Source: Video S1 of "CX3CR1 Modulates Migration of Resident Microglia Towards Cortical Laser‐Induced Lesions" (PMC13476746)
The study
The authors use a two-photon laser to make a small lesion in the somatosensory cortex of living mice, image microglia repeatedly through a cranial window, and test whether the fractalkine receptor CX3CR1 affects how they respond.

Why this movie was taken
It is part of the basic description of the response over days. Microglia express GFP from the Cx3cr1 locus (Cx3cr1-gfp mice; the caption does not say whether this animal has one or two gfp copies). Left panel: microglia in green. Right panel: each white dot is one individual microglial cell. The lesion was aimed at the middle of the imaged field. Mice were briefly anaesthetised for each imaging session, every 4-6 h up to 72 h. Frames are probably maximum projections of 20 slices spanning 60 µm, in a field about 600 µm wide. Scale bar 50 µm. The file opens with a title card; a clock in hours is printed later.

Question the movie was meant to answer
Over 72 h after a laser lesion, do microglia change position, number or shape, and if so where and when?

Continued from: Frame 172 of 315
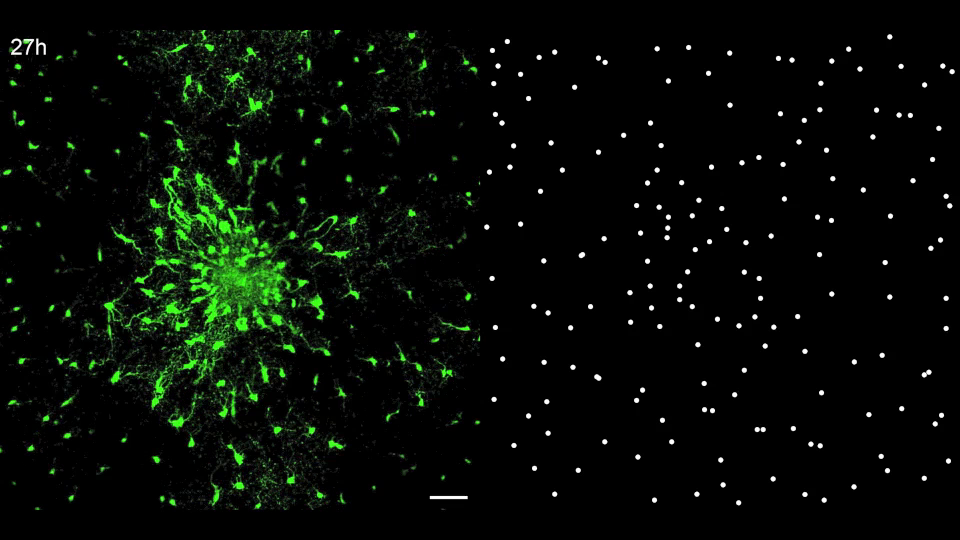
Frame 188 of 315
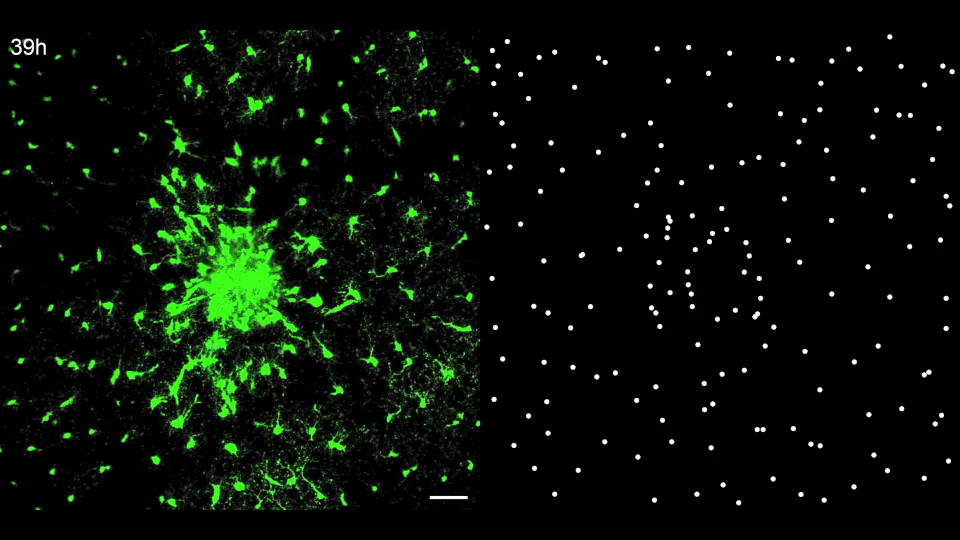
The microglia are now filling in the lesion core, in the replay's 27h-39h. At 30h, a rim of elongated somata still surrounds a dim, hazy GFP-positive centre. By 33h-36h, separate inward-pointing bodies cover much of that centre, and by 39h they merge into a saturated mass. The bodies become distinct before saturation, so tighter packing or entry from other depths probably contributes, although general brightening helps reveal them. Tracked somata that move outside the core typically advance 15-30 µm, and distant ones mostly hold.

On the flank that aligned first, the fine mesh of processes gives way to thick cells lined up nearly end to end, possibly following shared tracks or earlier arrivals. A straight rod-like cell or process on the opposite flank, about 140 µm out, stays put from 33h to 39h. It is tilted about 40 degrees away from the direction of the lesion, so it may be following some other structure and is not a case of pointing without travel.

The hairpin shape is gone by 30h, replaced by a straighter inward-pointing cell, so my obstacle explanation is weaker; it was probably a transient process configuration or overlap.

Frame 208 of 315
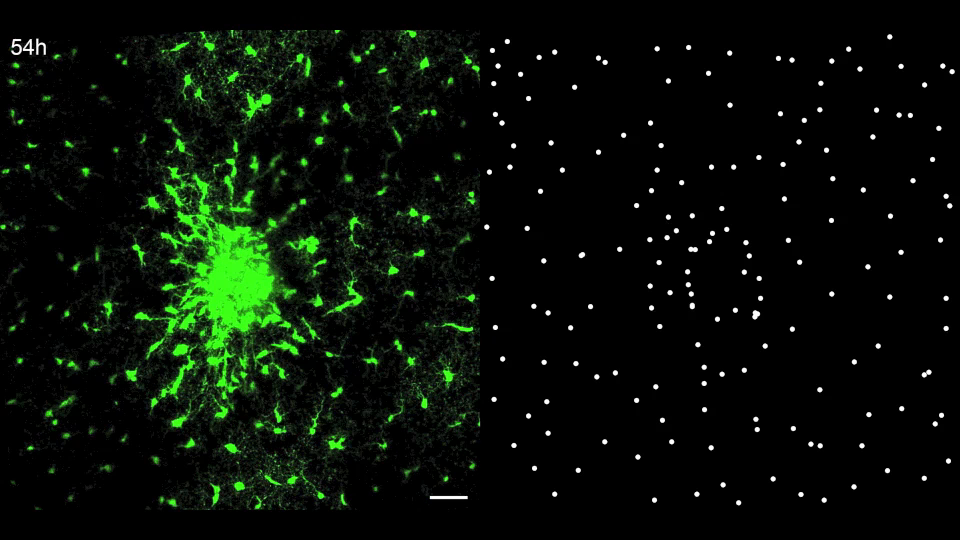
The microglia are ordering themselves more radially while recruitment continues at a crawl. On one flank of the core, the thick clumps of 39h give way by 48h to separate, slender cells with long processes reaching into the core, an arrangement still present at 54h. The cells are probably realigning along a persistent gradient, with each competing for access to the damage. Only about a dozen tracked somata moved inward over these 15 h, typically 10-25 µm or about 1 µm per hour, while the rest held still.

On the later-aligning flank, a forked cell about 150 µm from the centre stays in place. One arm is tilted about 40 degrees off the lesion's direction and the other branches away from it, so it is not clearly aimed at the damage. A branched neighbour closer in also stays put. Farther out, about 265 µm from the centre, a second soma appears beside a single cell by 42h and remains; it could be a daughter cell or an arrival from another depth.

At 48h the core is less saturated and resolves into packed, elongated bodies, then saturates again by 51h. That supports a core built largely of cells or their thick processes, and shows that the merging I described at 39h was partly display saturation, not loss of cell boundaries.

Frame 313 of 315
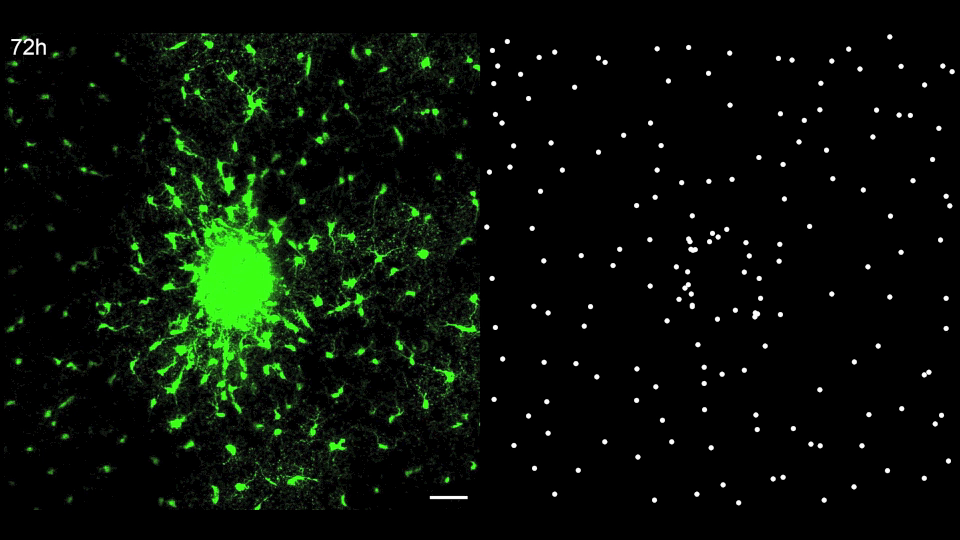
The microglia spend the final 18 h (54h-72h) compacting the cluster, while apparent division adds cells outside it. The movie breaks off at 54h, replays 00h-72h in full and then repeats 57h-72h, so this is the same response again. Beside the flank that aligned first, several tracked somata close 20-40 µm toward the core, about 1-2 µm per hour, and crowd along its edge. The thick, interlocked cells of 54h give way to shorter, more separate bodies around a rounder core, probably because the nearest cells joined it and others retracted their processes. Saturation hides how many cells it holds.

The later-aligning flank also contributes: a few somata there, one starting about 170 µm out, advance 25-30 µm. Here, 150-205 µm from the centre, four single cells become pairs between 54h and 66h, including the forked cell, whose arm becomes a separate soma. The pairs persist at 72h with only one member dotted. Division is the likeliest reading, though this movie carries no division marker. Several cells on this flank show longer fine branches at 72h, either early re-ramification or better signal.

Outer somata do not shift to refill the thinned zone 200-300 µm out, so even tiling has not returned. Overall, processes reach first and somata follow, mostly from within about 250 µm; total cell number remains unresolved.

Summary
Microglia tile the cortex as spaced residents, and here they leave that tiling to gather at a focal lesion. At 00h they are dispersed, roughly 50 µm apart, with no central cluster. By 12h, cells out to about 200 µm have sent long processes into the core and about a fifth of tracked somata have already moved inward, typically by 20 µm. Travel peaks between 12h and 24h, when about 50 somata per 6 h advance at 3-4 µm per hour, and by 24h a rosette of rounded cells surrounds the core. Recruitment then slows mainly because fewer cells move, from about 20 per 3 h at 24-27h to one or two by 36-39h, with a trickle to 72h. From 27h to 39h the core fills, and by 63h it is a dense mass ringed by inward-pointing cells that persists at 72h. From 57h, several single cells 150-205 µm out become pairs, probably by division. Purines acting through P2Y12 attract processes in other injuries; a longer-lasting cue from damaged tissue or early arrivals probably sustains the travel. Containment and debris clearance are likely functions, but neither is shown. After the first 72 h the movie replays the same response: 00h-54h, 00h-72h, then 57h-72h.

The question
The movie answers this partly. Position changes clearly: about 63 of 78 tracked microglia starting within 250 µm end more than 10 µm closer, about a third of those at 250-300 µm do, and almost none beyond (frames 76, 84, 92, 140, 156, 313). About two thirds of the inward travel is complete by 24h. Shape changes too: polarised processes by 12h, elongated cells by 18h (frame 164), then thicker, shorter cells near the core. Fine branching at 00h is poorly resolved, so the baseline shape is uncertain. Local density rises around the lesion: tracked cells within 100 µm go from 6 to 29, while the zone at 200-300 µm thins. Total number is unresolved, though probably not constant: four cells become pairs after 54h (frames 140, 152, 313), yet the dots stay at 170-172 because they follow a chosen set. The core is saturated and largely undotted. One animal of unstated gfp copy number cannot test CX3CR1's role.

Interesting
1. Processes reach the lesion hours before most somata travel. The study's 75-minute recording (Video S2) shows processes at the burn within about an hour, whereas soma travel here is under way by 12h and peaks at 12-24h. Travel may need cytoskeletal remodelling or a second, longer-lived cue. The order is fairly certain, the mechanism a guess. Blocking P2Y12 before the lesion or only after polarisation, with hourly imaging, would separate the two.

2. Recruitment is staggered: one flank aligns by 12h and the opposite by 18h, but the later flank then advances as much as the others. A delay in cue or readiness, rather than a lasting block, would explain that. Vessels, tissue texture or cell state could cause it. I am moderately sure, since patchy signal may contribute. Labelling vessels and averaging many lesions would test whether local anatomy predicts the delay.

3. Outer microglia do not move in to refill the thinned zone by 72h, but near its inner edge cells appear to divide. After laser microbleeds, microglia likewise migrated from within 200 µm and then, from about 40h, divided in a shell near 175 µm where density had dropped (PMC6019563), and the study shows one EdU-positive division of its own (Video S3). Losing neighbours may therefore prompt division rather than retiling by migration. I am fairly confident that the pairs form, less so that all are divisions. Imaging for weeks with sparse multicolour labelling and EdU would distinguish division, depth entry and outer-cell migration.

